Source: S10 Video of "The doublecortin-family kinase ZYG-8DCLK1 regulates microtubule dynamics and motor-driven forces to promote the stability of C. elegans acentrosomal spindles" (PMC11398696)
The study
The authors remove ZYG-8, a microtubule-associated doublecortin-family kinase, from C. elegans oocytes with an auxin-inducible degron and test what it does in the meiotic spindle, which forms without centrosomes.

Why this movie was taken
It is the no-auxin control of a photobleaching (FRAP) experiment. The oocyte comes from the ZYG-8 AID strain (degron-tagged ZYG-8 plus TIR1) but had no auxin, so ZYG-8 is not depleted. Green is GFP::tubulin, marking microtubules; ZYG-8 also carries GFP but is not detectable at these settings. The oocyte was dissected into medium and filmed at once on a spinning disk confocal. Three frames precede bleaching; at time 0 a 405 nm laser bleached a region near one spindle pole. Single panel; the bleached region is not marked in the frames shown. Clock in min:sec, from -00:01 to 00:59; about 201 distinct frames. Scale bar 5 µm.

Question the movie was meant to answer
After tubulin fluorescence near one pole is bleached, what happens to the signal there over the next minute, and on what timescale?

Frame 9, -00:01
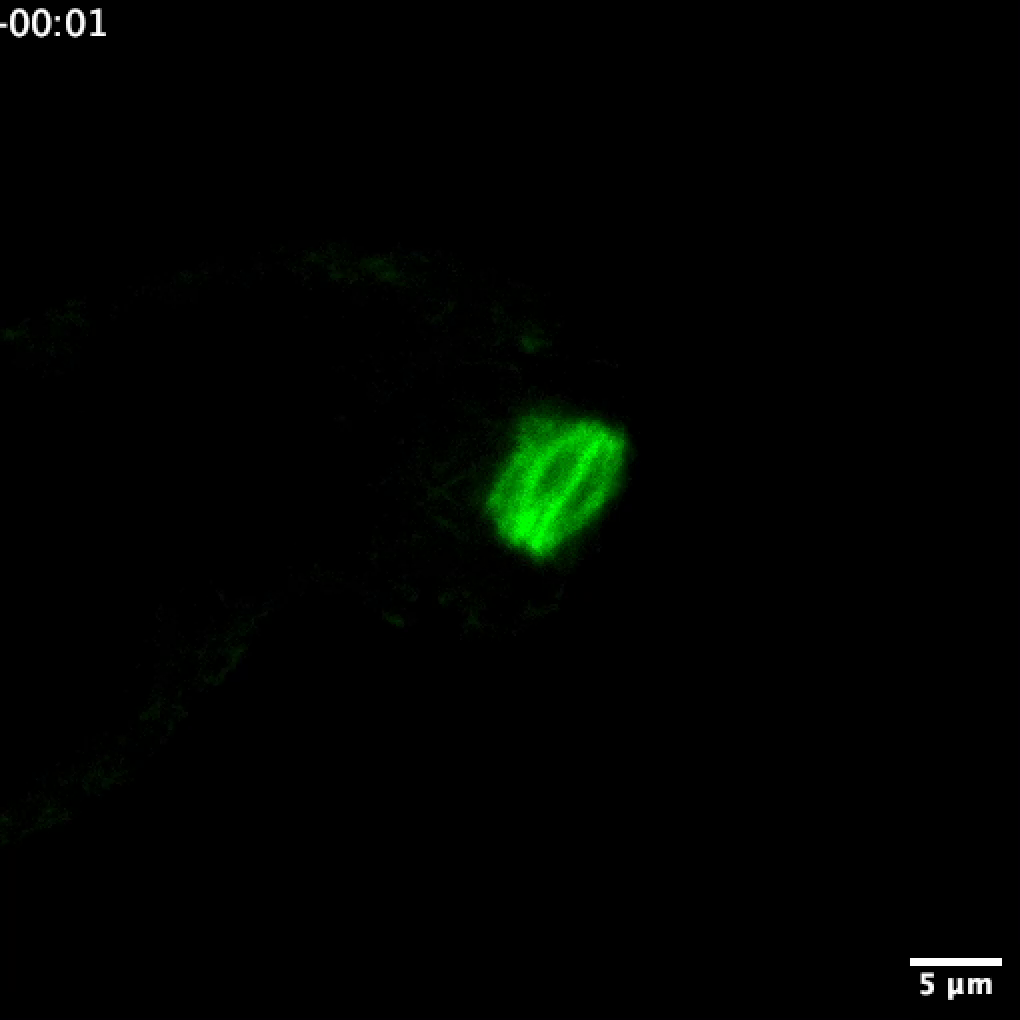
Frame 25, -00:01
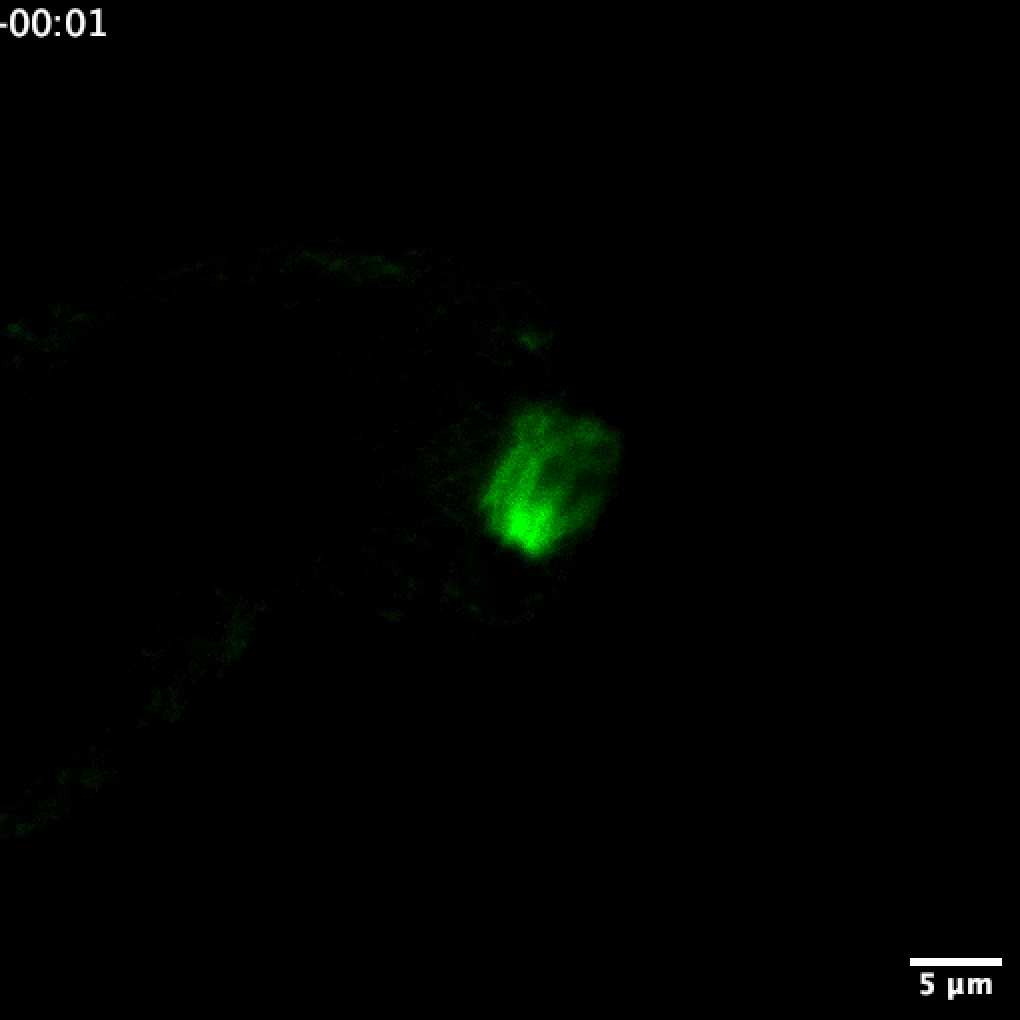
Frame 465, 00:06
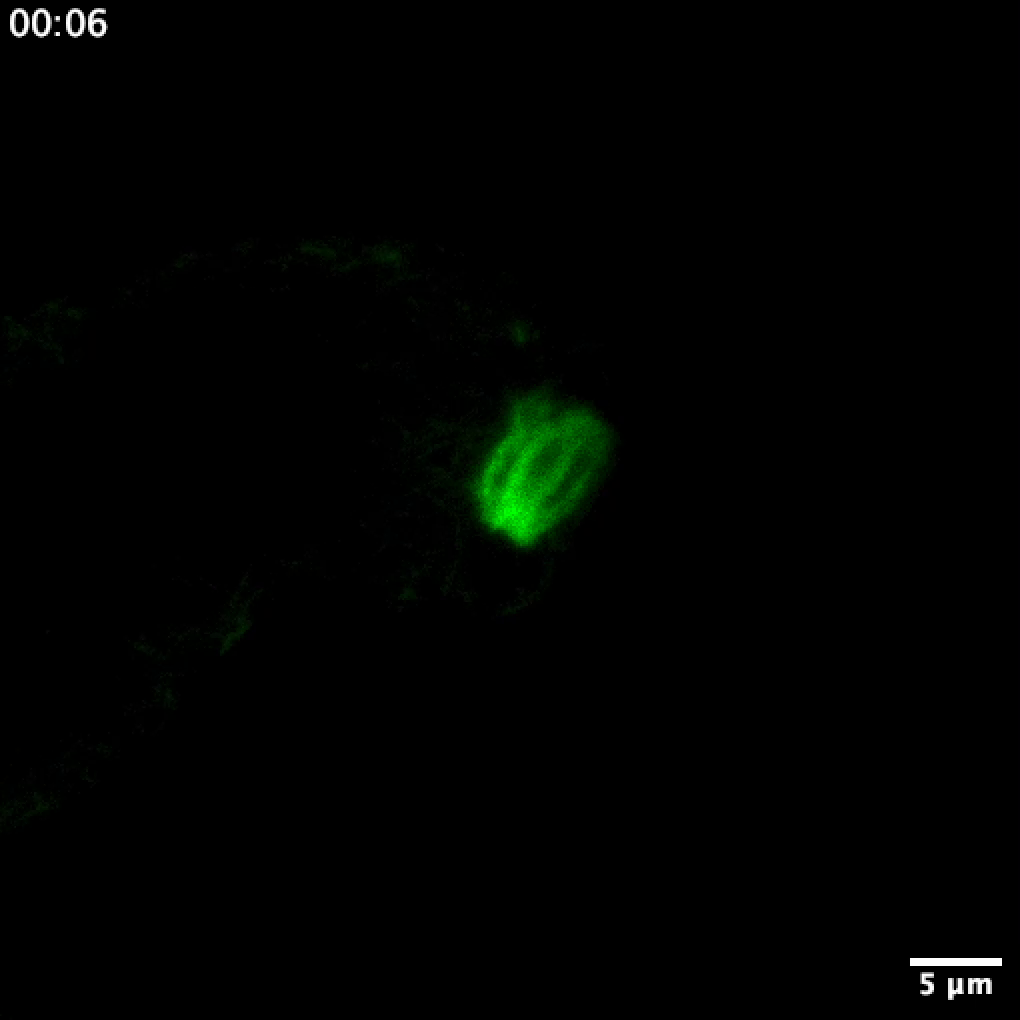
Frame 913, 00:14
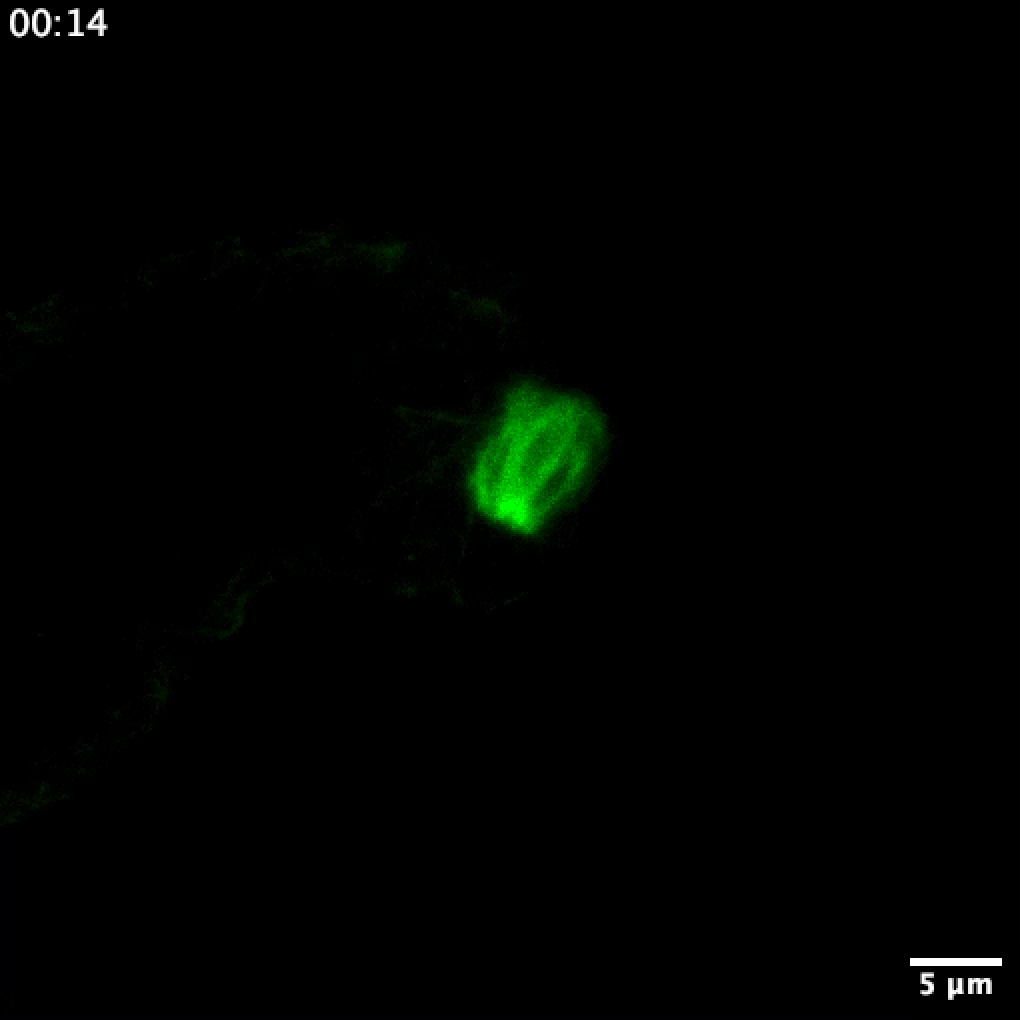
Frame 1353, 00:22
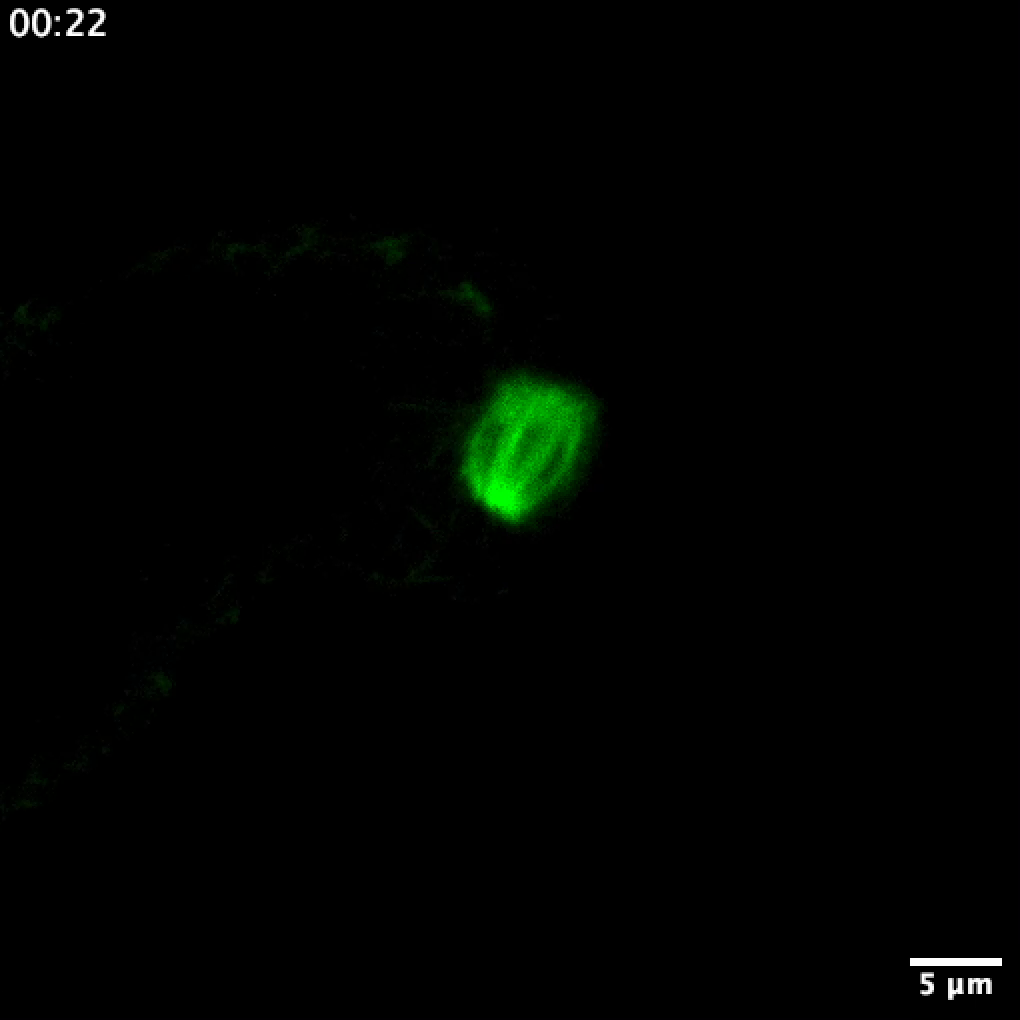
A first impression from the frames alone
Bleached half refills first beside the midspindle while the bright zone of the other half draws in toward its own pole. Seen: in the first 15 to 20 s the bleached end regains GFP::tubulin sooner next to the midspindle than at its pole tip. Over the same time the bright zone of the unbleached half shrinks from along the bundles to a compact polar patch. Nothing bright crosses between poles. Inference: new polymer assembled near the midspindle or chromosomes moves poleward in both halves, on top of exchange from the soluble pool, so a single FRAP half-time near a pole would mix flux and turnover. Any ZYG-8 effect on recovery could then be an effect on sliding or flux. Faster turnover near the midspindle, or a roll through focus, could look similar.

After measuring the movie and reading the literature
Bleached spindle half refills from the middle outward
After one end of a worm egg's spindle is bleached, signal returns first near the middle and later at the pole while part of the unbleached half briefly dims, which fits the steady outward movement of spindle fibres that another group has already measured in these spindles.

Two limits first. The test that would settle this, a narrow mark followed beside labelled chromosomes, is not in these files, and there is no spindle known to lack flux. And model fitting did not decide: under a tight gain limit, flux beat position-dependent turnover in 2 of 6 strips and lost in 4.

What is seen is firmer. After one end of this control spindle was bleached, signal returned first beside the middle. In the strip through the bleached bundles, an inner and an outer site bleached to the same level regained half their loss at 11.9 and 23.6 s. Inner-first refilling held in 5 of 7 strips across the spindle and in 5 of 5 in the auxin-treated pole bleach, S11. The first reader's second point, that the bright zone of the other half draws in, is real but local: the unbleached inner flank dimmed by more than 8% in 3 of 7 strips, most strongly from 0.95 to 0.75 of prebleach before returning to 0.95, and in 2 of 5 strips of S11.

The dimming matters because exchange with a bright pool should not darken a bright neighbour. Dark polymer carried outward from the centre would. In simulation flux gave such a dip; turnover gave it only with a dim pool. Midspindle bleaches agree in part: in S13, ZYG-8 depleted, flanks dimmed and the darkest point moved outward in 5 of 6 half-strips each; in the control S12, 4 of 8 each. My flux fits returned false speeds on turnover-only data, so I give no rate. The spindle turns and brightens, which may explain some patchiness. I put transport at about 0.7, and central turnover with a dimmed pool at about 0.2. Assembly at chromosomes and motor sliding are untested.

The source paper reads recovery in one hand-moved ROI purely as turnover; Fig 7 and S5 Fig show no axial profile, and a search for flux found nothing. But poleward motion in these spindles is published: Lantzsch and colleagues measured 8.5 ± 2.2 µm/min with bleached stripes. The control finding is therefore already known, seen through a wide bleach.

What is left is a caution, that a pole ROI can mix transport with exchange, and a suggestion from two oocytes that outward movement continues without ZYG-8. Neither overturns the paper: its midspindle recovery was slower without ZYG-8 as well.

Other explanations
1) Faster turnover in the middle than at the poles, with a locally dimmed tubulin pool (about 0.2). Explains refilling order and a flank dip, and fits 4 of 6 strips better under the tight gain limit. Against: it uses up to four more free rates; in the main bleached strip it needs a pool plateau of about 0.75 although the bleached half regains at least its prebleach level (this regain is partly focus or rotation); the source paper and PMC8225387 report similar half-times at pole and centre.
2) Uniform turnover plus spreading (under 0.03). Worst fit in every strip tested with gain held near zero; no dip of the observed size.
3) Rotation or focus change as sole cause (about 0.07). The spindle turns and brightens, dips are patchy across strips, and late S13 dimming may be this. Against: it starts within 10 s and refilling order follows the bleached side in both pole movies.
4) Graded bleach depth (under 0.03): in the main strip inner and outer sites both start at 36.
5) Saturation: cannot produce dimming at 117-159 grey levels.

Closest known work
Nearest, opened: PMC8225387 (Lantzsch et al, eLife 2021). Same system: C. elegans metaphase I oocyte spindle, GFP tubulin. Narrow stripes near the poles moved poleward at 8.5 ± 2.2 µm/min (n=6), half-times 4.9 s (centre) and 4.1 s (pole). This already establishes the main inference. Left as new: only the suggestion that outward movement persists after ZYG-8 depletion.
PMC9757581 (opened): tubulin FRAP at oocyte poles; no flux in passages returned.
PMC13340844 (opened by word search): ZYG-8 in zygote spindle positioning; cites a preprint on KLP-18-dependent flux in the one-cell embryo (not opened).
PMC10775986 (opened by word search), PMC10005782 (same): no tubulin flux measurement in passages found.
PMC5333183 (abstract opening only): spindle FRAP curves yield one parameter; a related caution.

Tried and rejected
Fitted flux speeds as evidence of flux: rejected, turnover-only synthetic data also gave 0.2-5.2 µm/min. Contour speed as flux speed: rejected. Model preference as proof: rejected, flux wins only 2 of 6 strips under the tight gain limit. Flank dip as a whole-spindle feature: narrowed to 3 of 7 strips. S12 as strong support: not used (4 of 8 and 4 of 8). Flux changed by ZYG-8 loss: not claimed. Late brightness gains: not interpreted. First model fit gave no output; rewritten.

